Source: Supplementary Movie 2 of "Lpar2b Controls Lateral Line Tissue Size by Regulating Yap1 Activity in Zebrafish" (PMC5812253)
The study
The authors ask what the LPA receptor Lpar2b does in the zebrafish posterior lateral line. This system comes from the posterior lateral line primordium (pLLP), a group of about 100 cells that normally travels from the otic vesicle to the tail tip along the myoseptum and deposits cell clusters that become sensory organs (neuromasts).

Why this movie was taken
To follow the pLLP live after Lpar2b knock-down; a companion movie shows a control-morpholino embryo. This is a live, anaesthetised Tg(-8.0cldnb:lynEGFP) embryo injected with lpar2b morpholino (label "lpar2b MO"), filmed by epifluorescence from about 30 to 36 hpf. Membrane-bound EGFP marks cells of the pLLP and neuromasts; shown in greyscale, single panel. The printed clock runs from 0 to 388 min over 98 frames (about 4 min per frame if evenly spaced). No scale bar is visible, and the body orientation is not labelled.

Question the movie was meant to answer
How do the primordium and the cells it leaves behind behave over time in an embryo injected with lpar2b morpholino?

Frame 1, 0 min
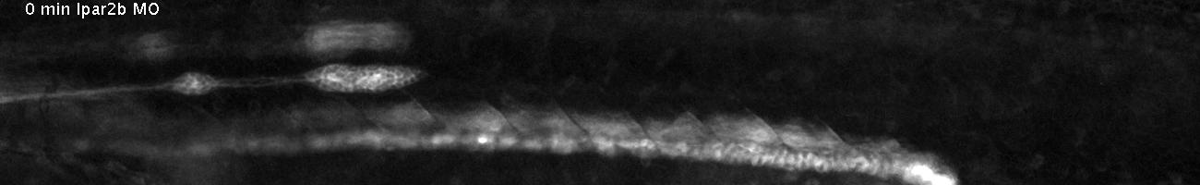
The posterior lateral line primordium is migrating tailward as a cohesive group, and the EGFP-outlined cells form a compact, elongated cluster with a tapered leading tip. Behind it, a thin strand of cells, probably the future interneuromast cells, connects to a small cluster already deposited as a presumptive proneuromast, which places the head behind that strand and the tail ahead. The blurred pair of similar shapes is probably the opposite side's primordium and deposited cluster, seen out of focus through the body. The bright ventral band is probably the pronephric duct, which this line also labels, ending near the cloaca.

From other work, the primordium follows a Cxcl12a stripe along the myoseptum: Cxcr4b drives movement while Cxcr7b at the rear removes ligand, so the group sustains its own gradient. Wnt activity at the front maintains progenitors and proliferation, and FGF signalling behind organises rosettes that are deposited in turn. Losing a receptor for the lipid LPA could affect speed, cohesion, cell number or deposition.

Knock-down has not abolished early migration or deposition here. The close-up shows the tissue ahead still free of labelled lateral line cells, so its path remains to be colonised. One frame cannot reveal speed, or whether this primordium is late or small compared with control.

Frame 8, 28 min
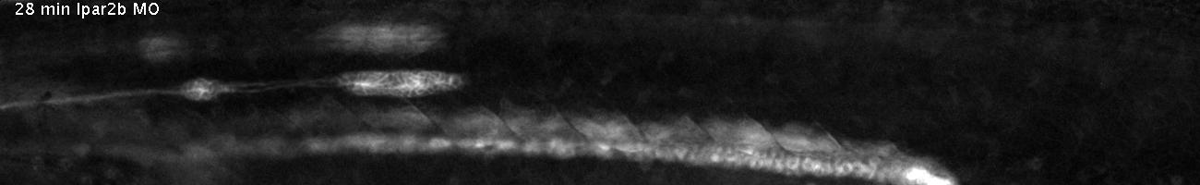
The knocked-down primordium is migrating tailward as one cohesive epithelium, advancing by about a third of its starting length in 28 min and leaving no new cluster. Its tip gains slightly more ground than its rear, so the group lengthens modestly. Leading cells are probably pulling a little ahead of the trailing cells, a stretch that can precede deposition. The out-of-focus primordium on the opposite side also advances, so both sides can still move.

Two bright membrane foci travel within the group, with cell outlines converging on them. They are probably the constricted apical centres of rosettes, suggesting that FGF-dependent organisation persists.

The deposited cluster creeps slightly tailward against nearly stationary somite boundaries, much less than the primordium, and the strand between them lengthens. Residual motility or tension through the strand could explain this.

Lpar2b knock-down has therefore not stopped guidance or broken cohesion here; slower migration or reduced cell number would need the control for comparison.

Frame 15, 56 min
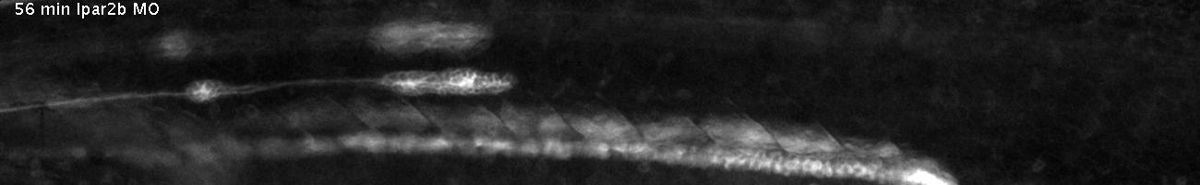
The primordium keeps migrating tailward without pause, its tip gaining nearly half a body length in 28 min. That is about a third faster than before, so guidance and traction are holding up after lpar2b knock-down. The rear gains only about two-thirds as much, so the epithelium lengthens again, by roughly 15%. Its membrane foci persist, one in the broad middle and one nearer the rear with a narrower stretch between. Trailing cells are probably consolidating a rosette that may later be deposited, but no cluster has separated yet.

The strand lengthens as the primordium pulls away from the earlier cluster, whether by stretching of existing interneuromast cells or by adding trailing cells, which this view cannot distinguish.

That cluster has almost stopped, as expected once deposited cells lose their drive to migrate. The opposite side's cluster still creeps tailward, which argues against whole-embryo drift and suggests that it settled more recently. The opposite primordium advances at a similar pace.

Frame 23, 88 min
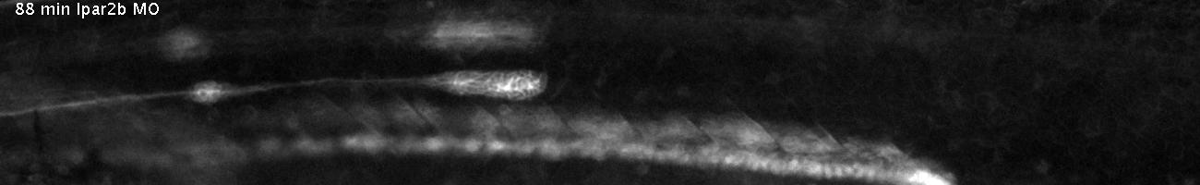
The knocked-down primordium is still migrating, but its leading end is slowing while the trailing cells catch up, so the earlier stretch has relaxed without releasing a cluster. Its tip advances about a quarter of a body length in 32 min, less than before and slowest in the last 12 min, while the rear gains nearly twice as much. The epithelium shortens by about a fifth, its tapered front becoming broad and blunt. Leading cells have probably lost some directed protrusion or traction, though ordinary fluctuation in a cohesive group is possible.

Elongated rear cells still converge on a focus, consistent with a persisting rosette. The middle focus spreads into a mesh of cell outlines, perhaps through rearrangement or tilting out of focus. Some of the rear's apparent gain could be trailing cells thinning into the strand.

The opposite primordium's tip gains more and almost draws level, so the slowdown is local. Without the control, it cannot be attributed to Lpar2b loss.

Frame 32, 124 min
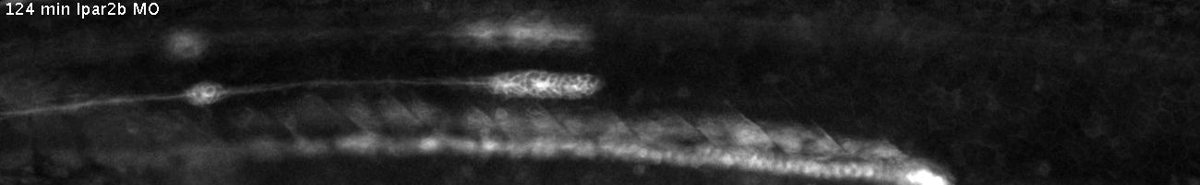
The knocked-down primordium regains pace, so the earlier slowdown was a temporary stall of its leading cells. Its tip gains about half a body length in 36 min, slowly at first and faster later, as the blunt front becomes tapered again. Leading cells have probably restored directed protrusion and traction. The rear keeps nearly the same pace, so the group stays cohesive and close to its previous length.

Inside, a bright, curved membrane line in the broad middle condenses into a compact focus, and another becomes clearer closer to the front by 124 min. This fits apical constriction remaking rosettes, favouring rearrangement or tilt over rosette loss earlier, although focus could still contribute.

No new cluster has separated. The strand behind lengthens while the deposited cluster now stays put, so residual motility or pull through the strand no longer visibly moves it. The opposite primordium advances about equally and remains nearly level. Guidance and cohesion therefore persist here after lpar2b knock-down; whether speed or cell number is reduced needs the control.

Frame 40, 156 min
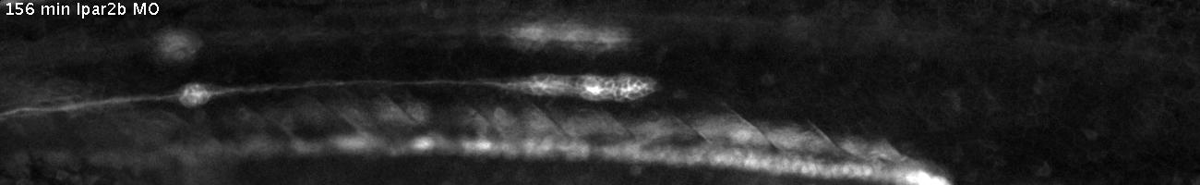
The primordium keeps migrating tailward while its trailing cells begin to lag, probably preparing to deposit the next cluster. The tip gains nearly half a body length in 32 min, fastest in the first half, while the rear gains roughly half as much, so the group lengthens by about a fifth. From about 140 min a narrowing separates the trailing cells and deepens, leaving a slimmer rear segment behind a broader front. The segments remain connected, so deposition is not complete. In other work, rear cells lose migratory drive as they mature, while cells ahead keep pulling.

Within the front segment, membranes gather into an intense focus that persists as it moves forward, probably the constricted apical centre of a rosette. Packing therefore continues after lpar2b knock-down.

The earlier cluster rounds up, consistent with epithelial consolidation. Its slight headward shift is partly shared by its opposite counterpart, suggesting body movement or growth rather than active migration. The opposite primordium advances less and falls slightly behind.

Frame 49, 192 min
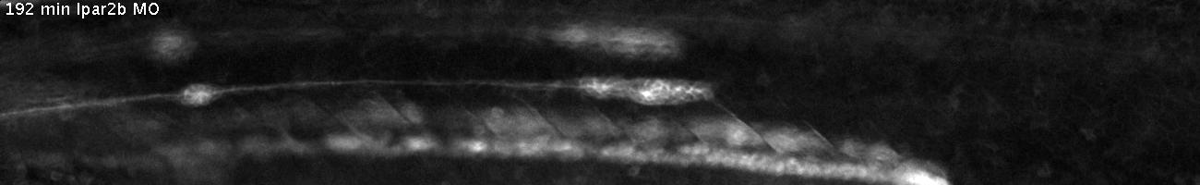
The knocked-down primordium migrates steadily tailward, and its trailing cells have resumed following, so the separation suggested at 156 min has not led to deposition. The tip gains a little over a third of a body length in 36 min without an obvious stall, while the rear gains slightly more and the epithelium shortens modestly. The narrowing behind the front segment becomes less distinct by about 168 min, then returns and sharpens by 192 min, with a slim, motile rear segment still attached. Pull through cell junctions, residual motility of rear cells, or both could keep them moving.

A bright membrane focus at the back of the front segment travels with the group from 168 min and becomes compact, while a weaker one marks the rear segment. These are probably successive rosettes, with the narrowing as the boundary between them.

The deposited cluster essentially holds its position, so the strand lengthens. The opposite primordium advances similarly; guidance and cohesion persist on both sides.

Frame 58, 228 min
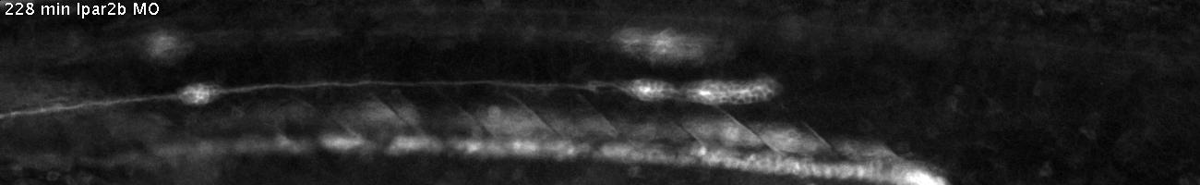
The primordium is now splitting off a presumptive proneuromast, as its trailing segment lags behind an accelerating front. The tip gains about half a body length in 36 min, faster after about 208 min, while the rear segment keeps moving at a little over half the tip's late pace. The narrowing deepens from about 216 min into a faint, thin neck by 228 min, and the rear segment becomes compact and oval. It still creeps tailward, so it has not yet settled and release is incomplete.

Cells flanking the neck gather around separate bright membrane foci, supporting the earlier idea that it is a rosette boundary. Rear cells are probably losing migratory drive as they mature, while leaders keep pulling. A small thickening stays in the strand behind, probably a trailing cell joining the interneuromast chain.

The opposite primordium advances less and falls behind. Knock-down therefore still permits rosette organisation and the start of another deposition; normal timing or size needs the control.

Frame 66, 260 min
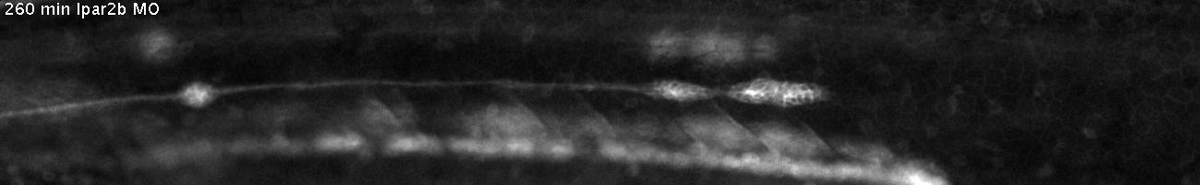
The primordium is carrying its deposition further: the front group pulls away while the presumptive proneuromast behind creeps on at the reduced pace it had reached by 228 min. The tip advances fairly steadily, by about half the front group's length in 32 min, and the trailing cluster covers only a little over half that distance. The neck between them lengthens into a thin, faint bridge, probably a few stretched cells that will become interneuromast cells. The cluster is still moving tailward, so it has not yet settled.

The front group keeps nearly the same length. Its cells remain gathered around one bright rear focus, and a second, more linear membrane focus ahead becomes a mesh of brighter outlines. This fits the next rosette already being organised after lpar2b knock-down, though a focal shift from about 244 min contributes to the sharper outlines.

The older cluster stays put and looks compact. The opposite primordium also advances. Its signal looks divided into lobes late on, but the foremost gap lies under a stationary dark structure, perhaps a pigment cell, so this does not show that it is preparing to deposit.

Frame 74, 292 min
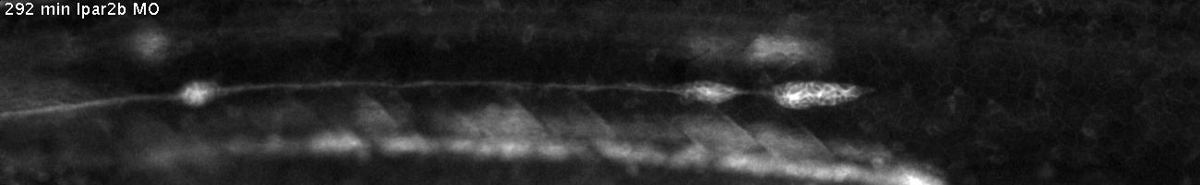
The primordium's leaders slow while the presumptive proneuromast behind them picks up pace, so the separation stops widening and a thin bridge of cells still joins the two. The tip advances by a little over a third of the front group's length in 32 min, falling to about half its earlier speed in the last 16 min. The group's rear gains more, so the epithelium shortens by about a tenth. The trailing cluster covers nearly the same distance as the tip, and the bridge lengthens only until about 272 min. The cluster is therefore not yet losing its drive; residual motility or pull through the bridge probably still moves it.

The front group's new rear edge rounds up as its cells close around the persistent bright focus. This fits the next rosette becoming the trailing unit after lpar2b knock-down. Ahead, membranes form a mesh without an equally stable focus. A slender extension appears at the tip from about 288 min, probably a leading-cell protrusion.

The opposite primordium advances at least as far, its leading lobe pulling away from fainter tissue behind. This could be deposition there too, though blur and dark structures lying across the tissue, perhaps pigment cells, obscure the separation.

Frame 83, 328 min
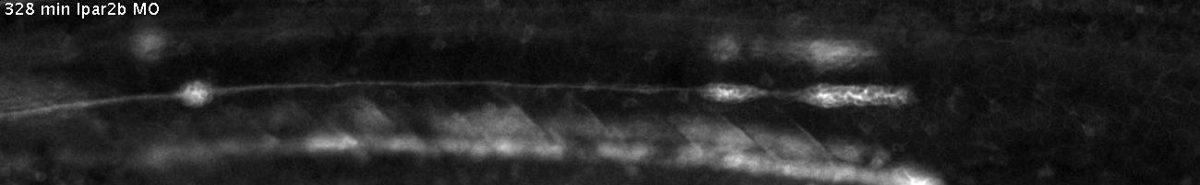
The new presumptive proneuromast is losing speed as the primordium travels on, so its deposition advances without being finished. The primordium's tip recovers speed and gains about half the group's length in 36 min, while the cluster covers only about a third of that distance, at roughly half its previous pace. It still creeps tailward on a lengthening thin bridge, suggesting that residual motility or pull is weakening, at least for now.

The front group's rear also lags its tip, so the group lengthens by about a fifth and its rounded back tapers toward the bridge. The rear membrane focus travels with the cells, and a second becomes distinct ahead from about 312 min. These are probably successive rosettes, so apical organisation continues to renew after lpar2b knock-down, although the rear focus looks more diffuse late on.

On the opposite side, the trailing tissue appears as a rounded patch while its primordium moves on. This fits deposition there, but a stationary dark structure lies just ahead of the patch, so its apparent slowness cannot be trusted. Whether spacing or cluster size is abnormal needs the control.

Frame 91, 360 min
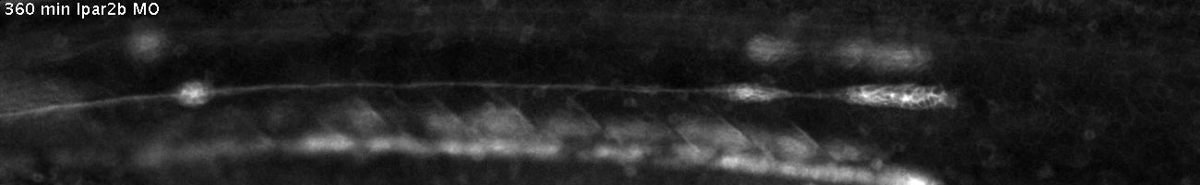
The primordium keeps migrating tailward as a unit while the new presumptive proneuromast trails behind, still not settled. Tip and rear both advance by about two-fifths of the group's length in 32 min, without an obvious stall, so the earlier lengthening stops. The cluster covers roughly half that distance, with a brief rise in pace between about 340 and 360 min, so its motion does not fade steadily. The bridge lengthens, and pull through it or residual motility could both contribute. The oldest cluster stays put.

Within the front group, the rear membrane focus persists and the one ahead sharpens from about 340 min, consistent with two successive rosettes. A notch between them at 344 min soon becomes indistinct, so it is not yet a deposition boundary. A rounded cell outline beside the forward focus at 356 min could be a dividing cell.

The opposite primordium also advances. Its trailing cluster emerges tailward of a stationary dark structure from about 348 min and is now a distinct rounded patch separated from the primordium, which supports deposition on that side as well.

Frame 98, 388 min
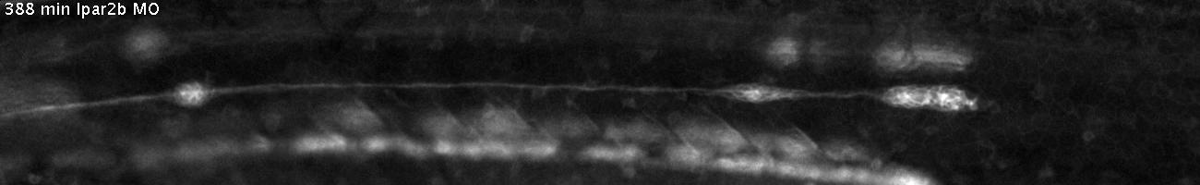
The knocked-down primordium keeps migrating but its leading end slows, while the cluster it has just left behind comes almost to rest. The tip gains about three-tenths of the group's length in 28 min, about a fifth slower than in the previous interval and slowest after about 370 min. The rear gains more, so the epithelium shortens by nearly a tenth. Its trailing cells are compacting against slower leaders, a milder version of the stall around 88 min, from which it recovered.

The rear of the new presumptive proneuromast now nearly holds its position while its front draws out into a bridge that lengthens and still joins it to the group. Its centre still edges tailward a little, partly because the somites beneath shift slightly headward. Its cells have probably lost most of their migratory drive. Membranes in the primordium regroup around two bright regions with a dimmer stretch between, consistent with successive rosettes. A narrow projection at the tip is probably a leading cell reaching ahead.

The opposite primordium's tip gains about half as much again and almost draws level, so the slowing is local. Its lobes look divided, although a dark structure crosses that gap.

By the movie's end, guidance, cohesion, rosette organisation and deposition all persist after lpar2b knock-down; any deficit in speed, size or spacing needs the control.

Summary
The posterior lateral line primordium migrates as a cohesive epithelium. In other work, leading cells follow Cxcl12a, while trailing cells mature into FGF-organised rosettes, lose migratory drive and are left behind (PMC12190344). In this lpar2b-morpholino embryo, the primordium travelled tailward throughout, its tip covering about five starting lengths in 388 min. Its leaders slowed around 60–96 min, more briefly around 276–296 min, and again from about 370 min; they recovered from the first two. One cluster had already been deposited at 0 min and stayed almost in place, joined by a lengthening strand of probable interneuromast cells. A narrowing isolated the rear segment from about 140 min, blurred, then sharpened by 192 min. From 216 min it became a thin neck, and by 260 min a presumptive proneuromast trailed on a cellular bridge. That cluster crept tailward unevenly, nearly matching the tip at 260–292 min, and almost settled in the last half hour. Bright membrane foci, probably constricted rosette apices, travelled with the primordium, which was about a tenth shorter by the end. The opposite primordium advanced similarly and also left a cluster behind.

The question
After lpar2b-morpholino injection, the primordium remains cohesive, keeps its direction and passes the level where the labelled pronephric duct ends, probably the cloaca. It releases one new cluster on the near side during filming. Frames 0, 88, 192, 292 and 388 min show migration, and 216–388 min show deposition. In the companion control, also one embryo, the near-side tip covers almost the same distance in the same time (within about 3%), so this pair shows no slowing of migration. The difference is in size and deposition: the control primordium starts about a fifth longer and ends about twice as long as the morphant's, after leaving two new near-side clusters rather than one. Lpar2b loss therefore appears to limit tissue size or cluster supply more than movement. One embryo each, overlap of the two sides in the control and unshown knock-down efficiency leave this suggestive; cell number is not measured.

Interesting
First, the morphant deposits fewer clusters although migration is no slower. Its first new cluster ends about eight somites behind-to-front from the old one, against about seven in the control, so that gap alone is not strikingly abnormal; the missing second cluster is. Too few cells, from reduced proliferation, could explain this, but the movies do not report division. Counting cells, mitoses and clusters in control, morphant, mutant and mRNA-rescued embryos would test it.

Second, the new cluster keeps moving for over two hours after its neck forms. The control's first cluster does the same, sliding for about three hours before it settles near 290–300 min, and gradual slowing of trailing cells is described in wild-type embryos (PMC1847803). Slow settling is therefore probably normal, perhaps a contest between pull through the bridge and fading motility. Laser-cutting the bridge should stop the cluster if pull dominates.

Third, leaders slow while trailing cells compact, yet the opposite primordium continues, suggesting local loss of traction or guidance. The slowing is clear; its dependence on Lpar2b is not, because the overlapping sides obscure the control's near tip. In other work, selectively slowing leaders can fuse rosettes (PMC12190344). Imaging leading-cell protrusions and rosette number, with and without Lpar2b, would test this.

